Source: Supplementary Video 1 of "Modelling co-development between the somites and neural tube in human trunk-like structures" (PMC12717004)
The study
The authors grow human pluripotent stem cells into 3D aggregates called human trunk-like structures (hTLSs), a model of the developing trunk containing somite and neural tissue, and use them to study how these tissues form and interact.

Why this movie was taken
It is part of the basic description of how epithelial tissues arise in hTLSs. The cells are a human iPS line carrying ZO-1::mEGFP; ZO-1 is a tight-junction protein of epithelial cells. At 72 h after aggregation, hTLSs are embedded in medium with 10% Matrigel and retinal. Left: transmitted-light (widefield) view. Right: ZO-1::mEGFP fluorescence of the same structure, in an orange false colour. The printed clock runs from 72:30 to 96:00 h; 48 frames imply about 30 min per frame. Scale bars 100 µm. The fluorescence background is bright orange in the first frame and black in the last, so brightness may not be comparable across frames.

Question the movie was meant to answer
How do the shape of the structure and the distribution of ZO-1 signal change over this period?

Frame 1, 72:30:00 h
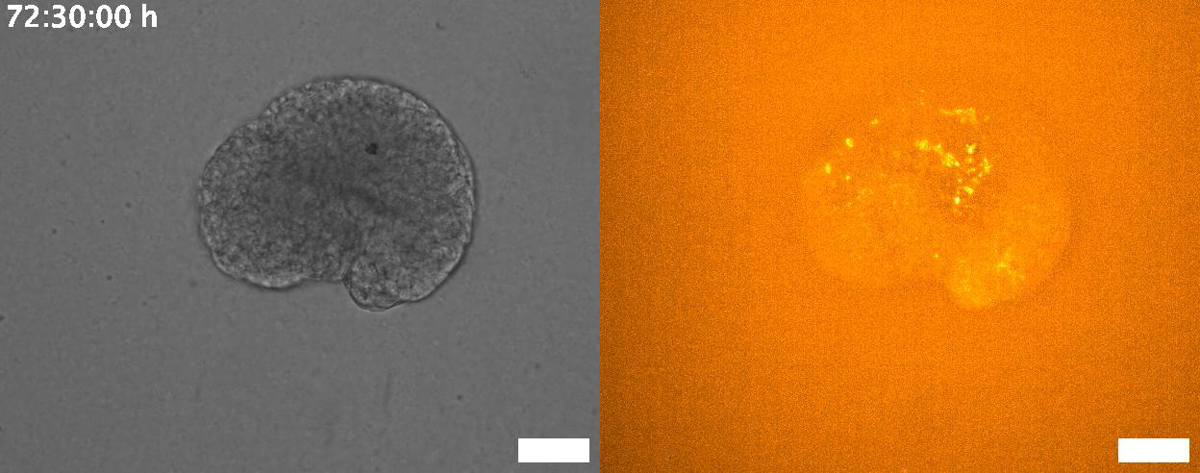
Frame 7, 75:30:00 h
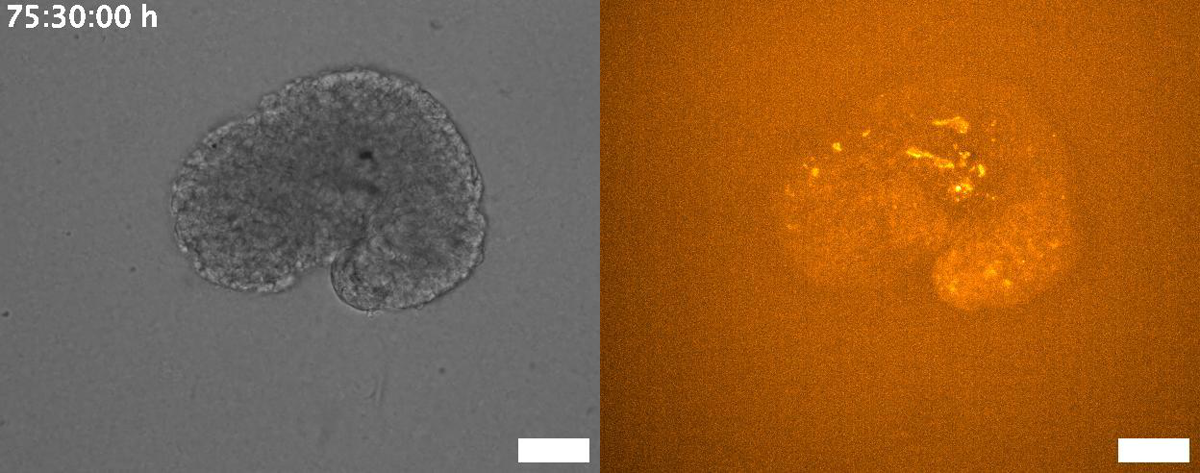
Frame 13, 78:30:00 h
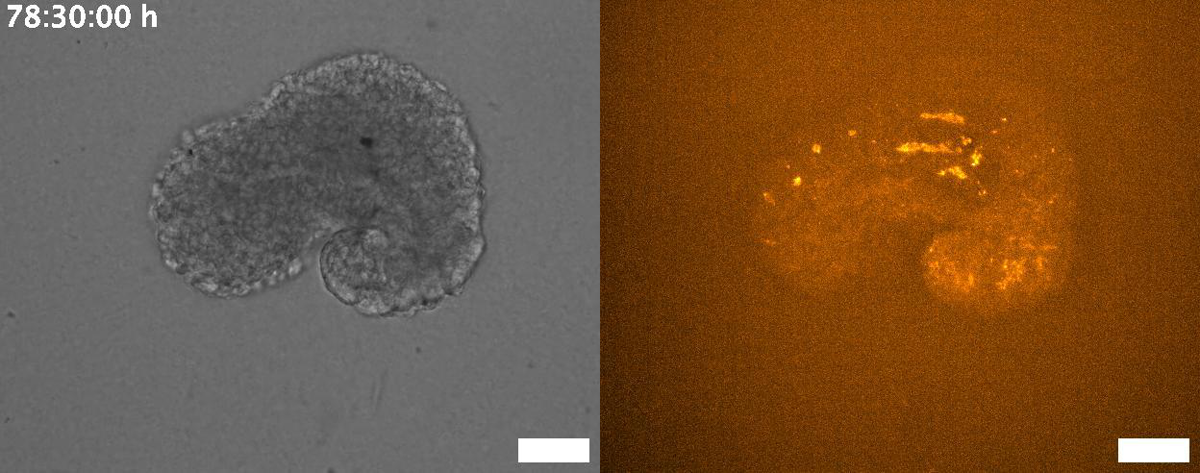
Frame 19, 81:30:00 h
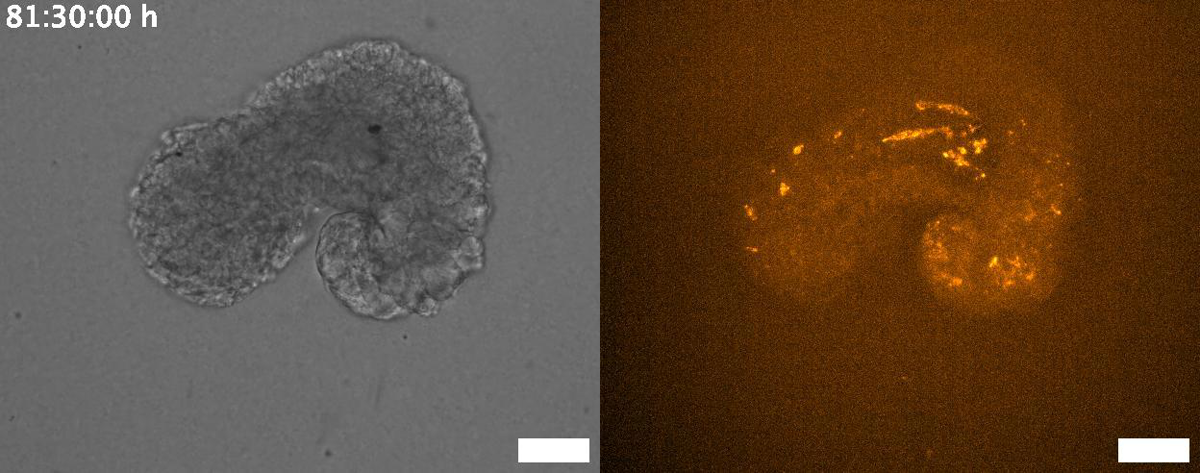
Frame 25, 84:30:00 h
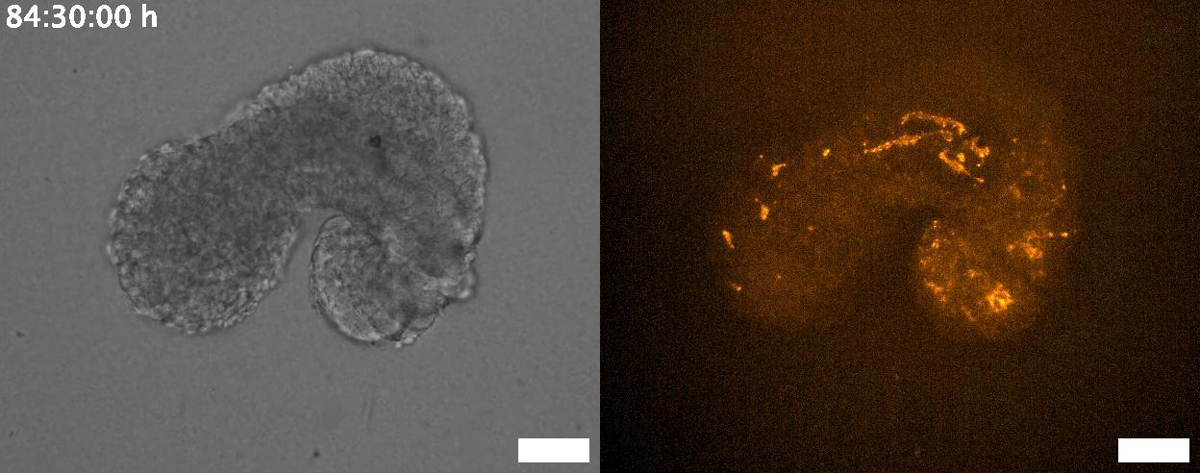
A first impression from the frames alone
Early flank foci serve as tissue landmarks and suggest that the axis stretches internally, not only at its tip. Seen: a short row of ZO-1 foci sits on the outer flank at 72:30. Similar foci can be followed through many frames as they move with the growing end; their spacing and their distance from the dark body beside the strands increase, while the leading foci stay near the leading outer flank. The inner end of the long strand is also carried toward the growing end. Inference: much of the lengthening may occur within already polarised or adjacent tissue by intercalation, division or stretching, not purely by adding new tissue at the tip. Focus identity across all frames is not guaranteed.

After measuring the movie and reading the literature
Young human trunk model stretches along its length
In one lab-grown human trunk model, bright spots present at the start drift apart as the body doubles in length, so the early lengthening includes stretching of existing tissue and is not made only by adding new tissue at the tip.

A trunk can lengthen by adding tissue at its tail end or by stretching tissue it already has. Cell tracks, division labels, photoconversion and depth are absent here, so this movie can test where length appears in projection, in one structure, and not why.

A few ZO-1 spots are present from the start and serve as marks. Three early flank foci and two later ones can be linked to the end. All 10 of 10 pairs move apart, by 1.5 to 2.05 times. From a dark body in the older part, the first focus goes from 146 to 325 um while the body axis goes from 313 to 615 um. The first reader was wrong on one point: the spots at the leading edge late in the movie are later arrivals, clear from about frames 9-10; the early ones end deeper.

Transmitted light gives an independent reading. Neighbouring patches along the image x axis lengthen in 60 of 67 pairs over the movie; the overall stretch is 2.17, with 0.68 across. Rigid controls give 1.00-1.01, and a synthetic movie with growth at one site gives one step, unlike the spread, though uneven, real profile. Pure tip growth is therefore rejected for this structure.

Several results narrow the story. Only the mid-body both lengthens and narrows (2.02/0.61, frames 1-25). The tip-most zone expands in both directions (1.94/1.28), and foci distal to the third one also separate. One measure puts only 11% of new length beyond that focus, but these results disagree, so no share is claimed. The oldest zone is poorly constrained. Convergent extension, oriented division, and expansion of a broad posterior progenitor zone all remain; the last is plausible since TBXT/SOX2 domains cover much of the aggregate at 72 h. Rotation or flattening may alter the numbers.

A second movie, later and from another line, shows weaker lengthwise stretch, 1.24, with no clear width change. It has no foci and is not a true repeat.

The paper reports cysts merging into a tract and prints these foci in Extended Data Fig. 1k, but does not measure or mention their separation, and attributes elongation to progenitors. Mouse gastruloids are known to lengthen and narrow with spread-out proliferation. This is a new case of a known kind. The part worth testing is that the cysts separate while becoming one tube: track nuclei in depth, with division blocked, in several structures.

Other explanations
1. Pure tip growth: about 5%. Needs fixed spacing of A, B, C; all three pairs separate 1.57-2.03x.
2. Broad posterior expansion zone: about 40%, overlapping with the main reading. For: tip-most patches grow both ways and C-F, E-F separate 1.8x and 2.05x; TBXT/SOX2 domains cover a large part of the 72 h aggregate (Fig. 2e,f), so A-C may begin inside it. Against as sole cause: D-A doubles and mid-body patches stretch with narrowing. It would still be internal expansion. Needs cell labels.
3. Even swelling: about 5%. Overall transverse stretch is below 1 and inscribed width at A stays about 295-346 um, although the tip-most zone alone does widen.
4. Uncurling, flattening or rotation through depth: about 15% as main cause. No z data. Could inflate both-way expansion at the tip; less able to separate neighbouring foci twofold.
5. Cysts sliding over mesoderm: partial. Brightfield predicts foci movement to roughly 10-25 px, but the depths may differ.
6. Drift, jumps, scaling or tracker error: about 3%. Rigid controls 1.00-1.01.

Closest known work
Nearest, opened: PMC10866519, mouse gastruloids: over 5 h long axis +52%, short axis -8%, area +38%; selected labelled cells show lengthening and narrowing; proliferation spread throughout; concludes hallmarks of convergent extension. Same: internal lengthening, no strongly localised growth. Left as new: a human structure with neural tube and somites, 23.5 h, neural cysts as marks that separate while joining, and narrowing seen only in mid-body.
Opened in passages: PMC13752376, mouse gastruloids on laminin versus floating, no axial strain in a human trunk model in the passages read; PMC11469962, human RA-gastruloids with neural tube and somites, live-imaged, elongation passages give no tissue strain.
Abstract only: PMC7612712, zebrafish presomitic mesoderm compaction-extension; PMC11620743, human embryo secondary neurulation has one lumen; PMC13756060, mouse gastruloids elongate with near-complete growth arrest.

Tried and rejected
My first version stated that about 89% of new length lies behind focus C. Withdrawn as a headline: it holds for the geodesic measure, but C-F distances and tip-most patches also expand. My earlier 'narrowing along the axis' is cut to mid-body for the same reason. First dark-body track lost its target after the frame 35-36 jump and was replaced. Straight C-to-tip distance discarded because the automatic tip point jumps. Scale-bar difference from Extended Data Fig. 1k looks consistent by eye. Hand-seeded points in Video 2 replaced by a grid with backward check and rigid control. Searches cover titles and abstracts of open papers only.

